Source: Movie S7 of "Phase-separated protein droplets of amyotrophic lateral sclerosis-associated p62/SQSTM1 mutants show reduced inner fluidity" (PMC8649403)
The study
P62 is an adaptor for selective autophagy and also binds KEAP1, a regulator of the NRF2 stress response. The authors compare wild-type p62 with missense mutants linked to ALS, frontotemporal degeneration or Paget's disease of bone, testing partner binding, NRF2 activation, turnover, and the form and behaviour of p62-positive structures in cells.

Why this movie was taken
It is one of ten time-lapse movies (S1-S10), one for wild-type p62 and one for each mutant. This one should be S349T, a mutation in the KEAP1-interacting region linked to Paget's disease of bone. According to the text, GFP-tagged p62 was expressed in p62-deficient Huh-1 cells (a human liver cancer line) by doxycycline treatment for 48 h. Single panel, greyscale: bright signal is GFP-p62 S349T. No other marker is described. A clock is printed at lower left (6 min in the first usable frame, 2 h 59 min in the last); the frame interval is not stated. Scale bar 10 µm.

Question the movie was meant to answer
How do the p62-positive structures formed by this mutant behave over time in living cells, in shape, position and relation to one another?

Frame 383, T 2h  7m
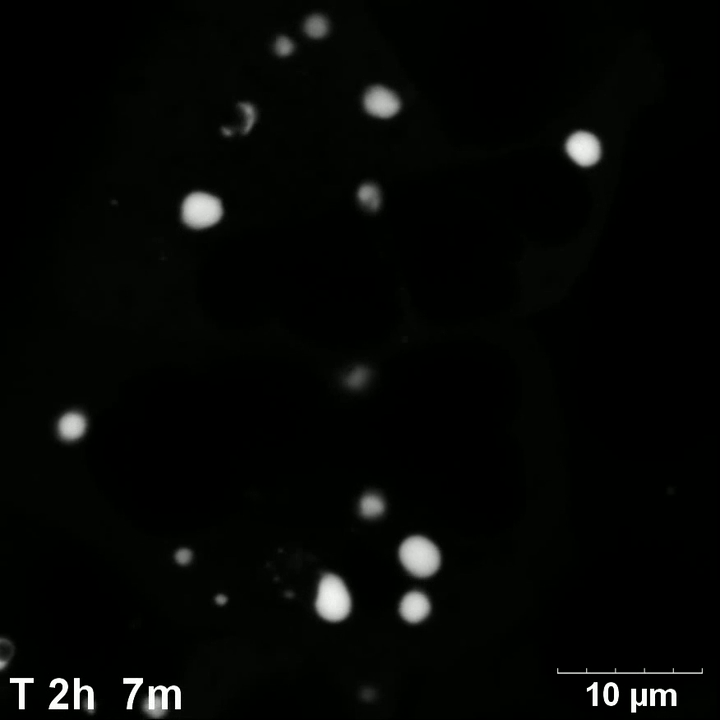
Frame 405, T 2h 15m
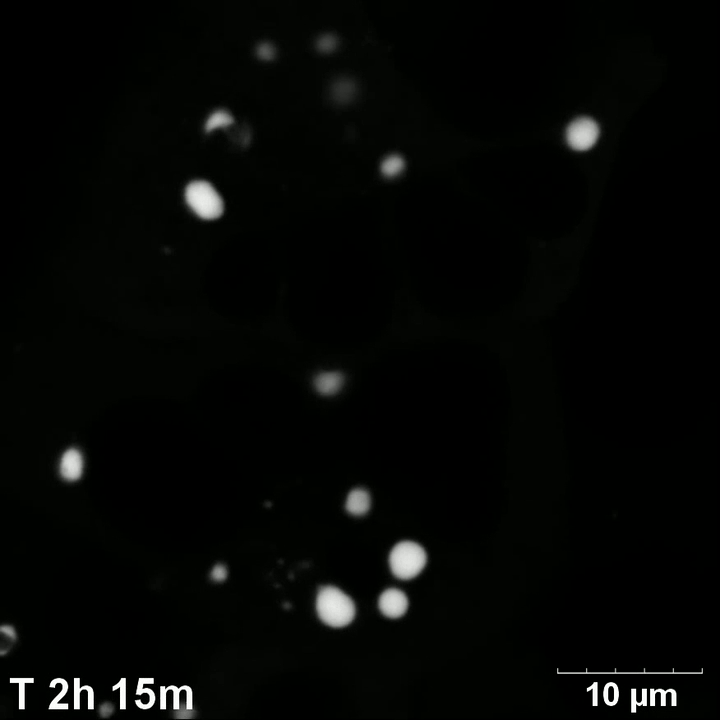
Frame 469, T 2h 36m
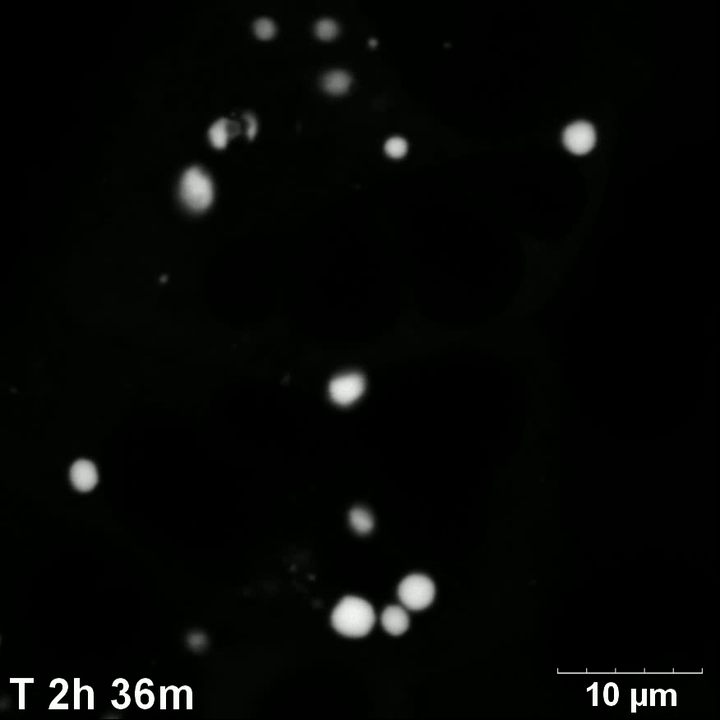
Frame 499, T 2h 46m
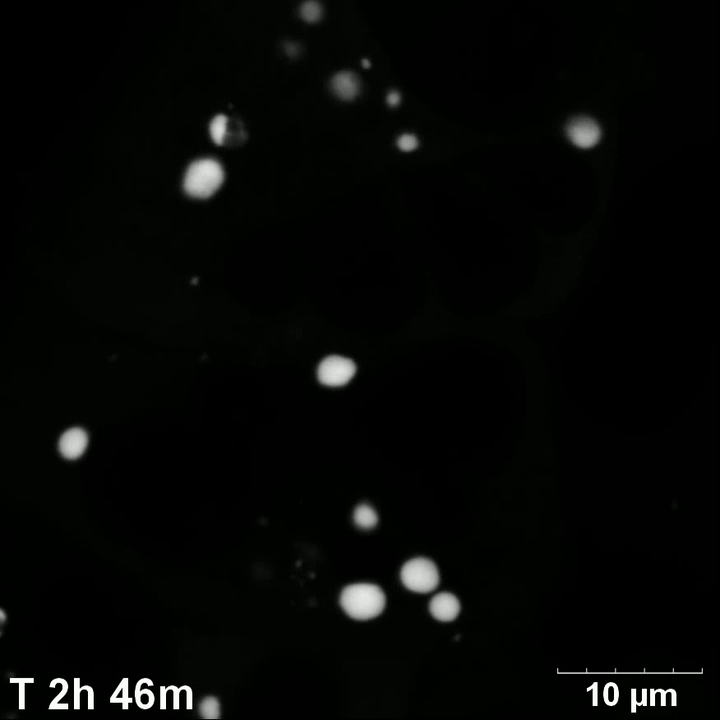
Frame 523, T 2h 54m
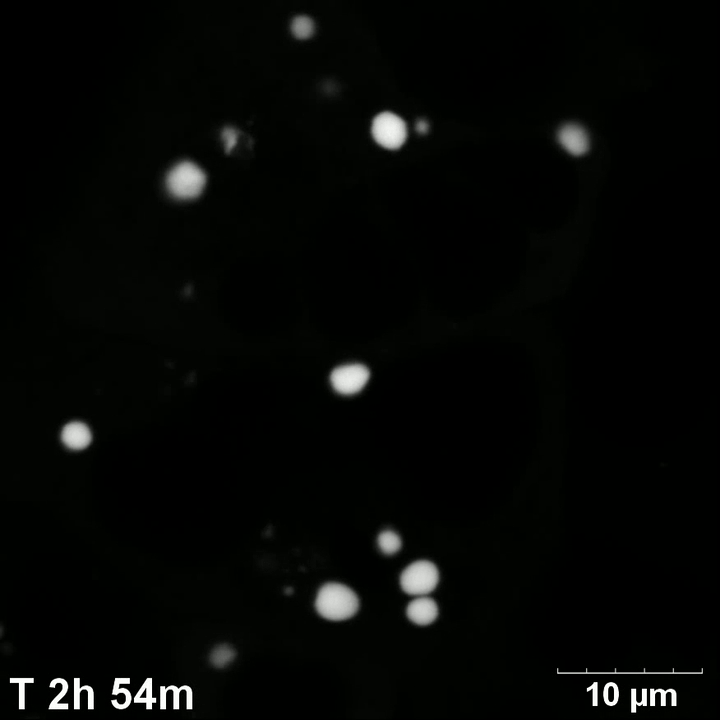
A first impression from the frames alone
A compact p62 punctum opens into a cap, a broken crescent and then two opposing caps around a dark core. Seen: a simple punctum until about 2h 4m becomes a cap, then a broken crescent around a dark core about 2 µm across by 2h 7m, a thick one-sided cap by about 2h15m, two facing caps from about 2h18m, one flat-faced cap at 2h46m, and dim fragments at the end. Established: p62 can condense on ubiquitin-coated organelles, including damaged lysosomes, and line growing autophagic membranes. Inference: p62 may be wetting a vesicle or lipid droplet (these are liver cancer cells), the vesicle may be swelling under a p62 patch, or the condensate may be hollowing. Separate facing patches that do not spread or join would imply partial wetting or pinned domains. The punctum-to-ring transition is the most interesting part, because it could be a coating event caught live rather than a pre-existing coat.

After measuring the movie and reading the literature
P62 droplet flattens onto a p62-poor round body
In one event in a living liver-cancer cell, a round droplet of mutant p62 became, within about four minutes, a cap and crescent beside a dark body roughly 1 to 1.6 micrometres wide, and later showed two facing caps for about 23 minutes; whether it spread on a surface or partly turned into view is not settled.

p62 gathers into droplets that can bind ubiquitin-tagged or LC3-coated surfaces (established). What cannot be tested here comes first: the movie has one plane and one channel, so neither rotation nor the identity of the dark core can be settled, and the body could not be found before contact because compression hides it.

In the S349T movie one droplet (1 event, 1 cell) is a round spot about 1.0 um wide until frame 370. From 371 one side flattens; by 376-379 it is a concave cap beside a dark disc, with faint specks on the far side. A broken crescent follows, then a thick cap with a thin far arc, two facing caps for about 23 min (413-483), and a lobed, dimming remnant. The first reader's description holds, with onset slightly earlier.

Three mechanisms were proposed: swelling, hollowing and coating. Core width shows no steady growth, but it varies between 1.0 and 1.6 um, and the cap-to-arc distance rises slightly. Swelling is therefore not supported, and a shifting section plane is possible. The disc lies outside the spot and is larger than it, which argues against hollowing. In-plane signal rises from 31 to 114 thousand units (361 to 469), then falls to 47 by 523; 4 of 5 control bodies vary modestly, but one swings twofold. The rise fits recruitment without proving it.

The serious rival is a coated body turning into view. A cap of the later size seen face-on should have been 23-30 px wide; the spot was 15 px and flattened gradually at steady brightness. Yet from 380 to 382 brightness, position and outline jump, and far-side coat was present when first seen. I put spreading on a pre-existing body at about 60% and rotation or refocus at about 30%.

The geometry is not unique: 3 objects in 2 of 5 movies show it, including a capped ring in a neighbouring cell and a beaded shell in wild-type Movie S1. It therefore does not belong to the mutant. S6, S8 and S10 were sampled too coarsely to call it absent.

The paper uses these movies only for movement and fusion; Figs 6, 7, S3 and S5 show no such event. It mentions earlier evidence that wild-type droplets surround membranes. The nearest paper opened shows p62 condensates bound to LC3 vesicles in vitro. What remains new is one live droplet-to-cap sequence, a case of a known kind. 3D imaging with lysosome, LC3 and lipid markers would settle it.

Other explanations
1. A pre-existing coated body rotating or entering the focal plane: about 30%. For: single plane; the jump at 380-382; far-side specks at first sight; varying core width; signal that rises and falls; one control body varying twofold. Against: the initial spot is too narrow to be the later cap face-on, and flattening was gradual at steady brightness. A smaller cap followed by a turn is not excluded.
2. Droplet hollowing from within: about 5%. Against: the disc lies beside the droplet and is larger (about 1.4 against 1.0 um), and the spot becomes a cap rather than a ring.
3. Vesicle swelling under a fixed patch: about 3%. Against: core width does not grow steadily. For: a slight rise in cap-to-arc distance.
4. Imaging artefact (saturation, compression, duplicates): about 2%. Against: unsaturated and continuous over about 100 distinct images.
Membrane body versus lipid droplet cannot be separated here; established knowledge allows both.

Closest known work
Nearest opened: PMC7782522, from work in the same cell line: p62-polyubiquitin condensates bind LC3-family-coated giant vesicles in vitro, and electron microscopy shows isolation membranes around and beside p62 gels. Same: p62 condensate on a membrane. Left as new: one live sequence in which a round droplet becomes a cap in a cell; not described in the passages read.
PMC10643672 (opened, passages only): p62 bodies gather ATG9/ATG16L1 vesicles. Differs: small vesicles around a droplet, not p62 around a micrometre-sized body. It cites Agudo-Canalejo 2021 (Nature) on wetting and autophagy, which I did not read.
PMC12669770 (not opened; title and opening of abstract): p62-enwrapped calcium-rich lipid droplet cargo. Same geometry by title; structural study, later than the source.
PMC11574277 (not opened): OPTN/NDP52 sheet-like condensates on ubiquitinated mitochondria. Same kind of surface condensate; other adaptors and organelle.
PMC13358411 and PMC6776906 (not opened): p62 at damaged lysosomes. Possible same substrate; induced damage.
PMC10686833 (not opened): stress granules plug damaged endolysosomes. Related physics, other condensate.

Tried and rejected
Hole detector over five movies (its first version in a check gave no output): 2 hits, both on the second S7 ring; it missed the open crescents and the wild-type shell, so its zeros are not evidence of absence. High-gain search for the dark body before contact: undecided because of compression blocks. Automatic axis profiles were partly captured by the neighbouring body; those frames were dropped. Swelling and hollowing were considered and disfavoured. Rise in signal as proof of recruitment: not accepted, because the signal later falls and one control drifts with focus.

